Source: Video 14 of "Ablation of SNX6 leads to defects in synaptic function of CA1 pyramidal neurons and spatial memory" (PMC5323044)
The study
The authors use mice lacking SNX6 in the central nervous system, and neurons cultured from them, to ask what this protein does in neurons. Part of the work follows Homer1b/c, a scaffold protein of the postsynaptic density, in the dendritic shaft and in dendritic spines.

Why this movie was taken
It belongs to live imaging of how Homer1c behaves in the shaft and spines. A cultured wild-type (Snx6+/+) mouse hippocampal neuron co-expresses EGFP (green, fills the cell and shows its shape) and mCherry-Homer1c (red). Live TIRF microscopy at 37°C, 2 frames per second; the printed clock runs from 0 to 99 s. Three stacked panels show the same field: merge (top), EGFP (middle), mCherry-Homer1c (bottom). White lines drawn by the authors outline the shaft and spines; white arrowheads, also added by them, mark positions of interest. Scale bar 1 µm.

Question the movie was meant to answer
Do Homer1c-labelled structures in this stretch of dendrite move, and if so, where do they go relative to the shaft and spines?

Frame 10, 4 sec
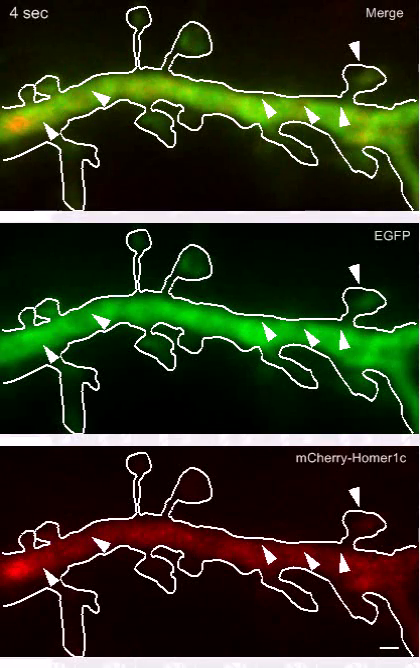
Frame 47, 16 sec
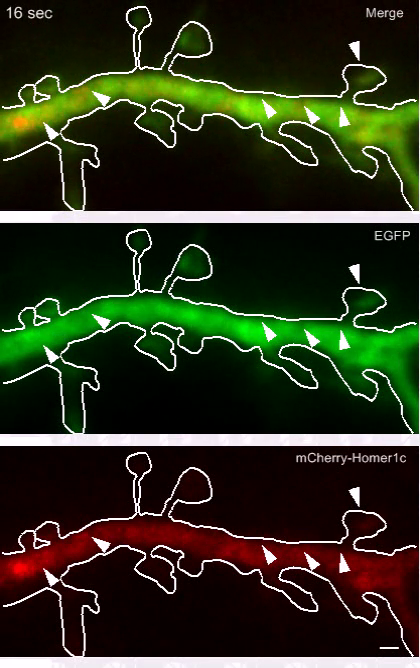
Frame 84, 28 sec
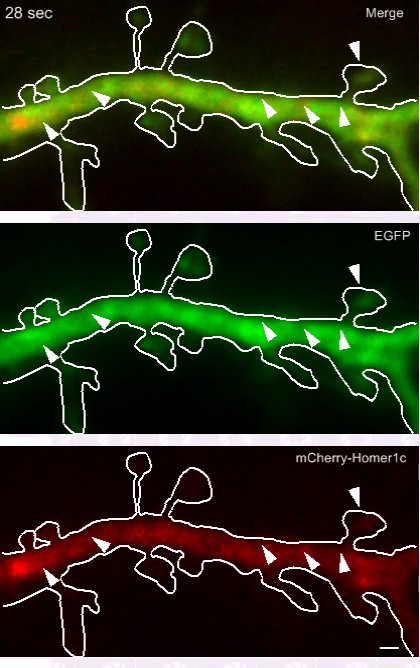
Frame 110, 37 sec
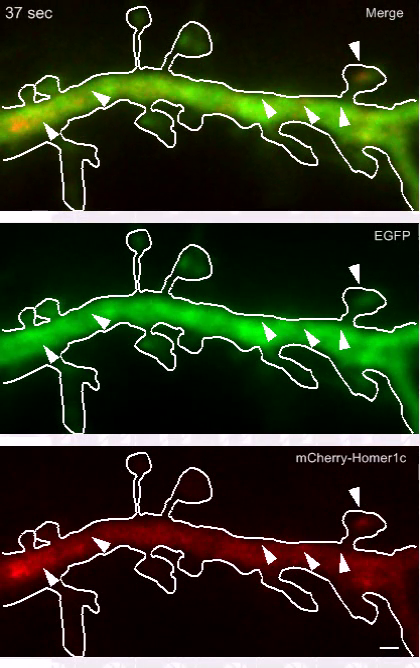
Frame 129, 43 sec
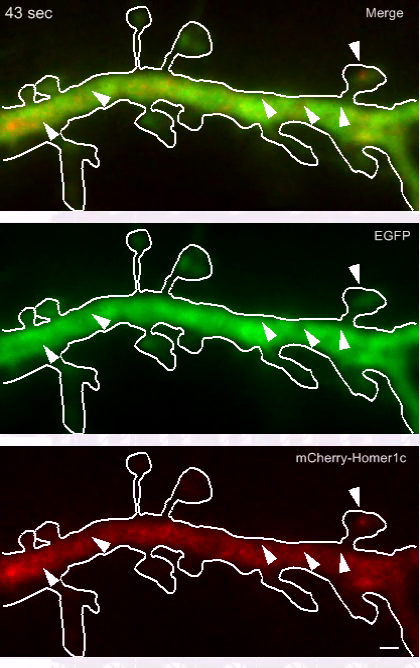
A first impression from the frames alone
One Homer1c assembly appears to travel from a shaft pool into a single spine. Seen: the mCherry-Homer1c patch stretches toward the branch at 9-11 s. A separate spot then advances in runs of about 1.5 µm/s, broken by pauses at 13-16 s and 22-24 s, and reaches the base of the marked spine at 27 s, about 17 µm away. Signal then rises in order in the neck, the near side of the head and deeper in the head by 36-37 s. EGFP shows no moving swelling and little change in the head. Known: scaffold supply to spines is often explained by diffusion and trapping, and runs at this speed suit microtubule motors. Inference: Homer1c can be delivered as a preassembled packet, possibly on a vesicle, from shaft to spine. Identity is inferred across 20 s, where the spot is not resolved, and through the neck.

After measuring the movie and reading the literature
Moving Homer1c spot enters a spine: already reported
In one event, a small bright spot of the synaptic scaffold Homer1c travels about 16 µm along a dendrite in about 19 s by the printed clock and then apparently into one spine, which stays brighter for at least a minute; this is what the authors published the movie to show.

What could not be tested comes first. No label marks the particle's identity through the neck, no motor or endosome marker is present, and no cell-filled Snx6-null movie is provided. The claim rests on one event in one compressed movie.

Homer1c is a scaffold of the postsynaptic density. Does it reach spines only by diffusion, or sometimes as a particle? Here a particle very probably arrives. A small mCherry-Homer1c spot leaves the bright patch at the left at about 8-11 s and can be followed at every second to the base of the marked spine at 26-27 s. It covers about 16 µm in 19 s, with pauses and one short backward step. The path scores a mean z of 5.8, against at most 4.0 in shuffled frames and 2.1 in EGFP. The gap that the first reader reported is faint but tracked. Speeds rely on the printed clock, because the file shows one image per clock second although the legend gives two frames per second.

Red signal then rises in order at base, neck, near head and deep head between 26 and 35 s, and a compact spot stays in the head to the end. The head's red peak goes from 58 to 105 with no gain in its EGFP peak. This head steps by 44 units; the four other measured spines in the movie step by at most 4, and six spines in Video 13 by at most 5.

Three measurements weaken the story. The travelling spot dims along its path and the head gain matches it only within about twofold. EGFP rises in the neck and near head at 24-30 s, before red reaches the near head, so shape or focus also changed. No compact spot is resolved in the neck.

The best reading is entry of one discrete Homer1c particle, with shaft runs that fit motors. 'Preassembled packet' and 'vesicle' remain untested.

It does not clearly repeat: Video 13 shows a spot shuttling in the shaft only, and Video 16, described as partial entry, is ambiguous.

The event itself is not new. The legend says the structure 'entered a spine', and the text gives it as the only entry seen in its mCherry-Homer1c series (791 wild-type and 547 knockout spines). The authors call it extremely rare and conclude that diffusion dominates, using FRAP. Direct kinesin-driven entry of another cargo is known (PMC5411814). Added here: only kinetics and a rough intensity estimate for this one event.

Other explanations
1. Chance linkage: shaft spot and head brightening are different objects (about 8%). For: no compact spot in the neck at 28-33 s, loose mass balance. Against: base, neck and head rise in sequence within seconds; other spine heads never step by more than 5 units against 44 here.
2. Focus, shape or spine movement in the TIRF field as the whole cause (about 3%). For: EGFP rises 8-19% in neck and near head at 24-30 s, before red arrives there. Against: red head peak rises about 80% with no EGFP peak gain. A partial contribution is likely.
3. Diffusion and trapping of free Homer1c (about 1%). For: the paper's FRAP shows slow exchange by a soluble pool (half-time about 108 s). Against: directional track and a compact head spot appearing within seconds.
4. Compression, repeats or display noise (under 1%). Against: shuffle, reversal and other-window controls.

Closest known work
PMC5323044 (opened, source): the same event in the same movie. What is left as new is only its kinetics and a rough intensity measurement.
PMC5411814 (opened, passages): KIF1A carries synaptotagmin-IV vesicles along microtubules directly into hippocampal spines. Same: direct shaft-to-spine cargo entry. Differs: cargo, identified motor, activity dependence.
PMC6737913 (opened, passages): myosin V and synaptopodin clusters in dendrites. Related spine positioning, different cargo.
PMC6873588 (search abstract only): KIF5 supports dendritic transport of PSD-95; spine entry is not stated in that abstract.

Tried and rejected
Width-averaged kymograph showed only track fragments; maximum projection with drawn lines masked recovered the track. EGFP, shuffles, random frames, time and space reversal gave no comparable path. First Video 13 run failed for memory, redone in a check. A claim that the head gained exactly one spot's worth of signal was dropped after a check. Video 16 was rejected as a clean repeat. Snx6-null entry frequency could not be tested.

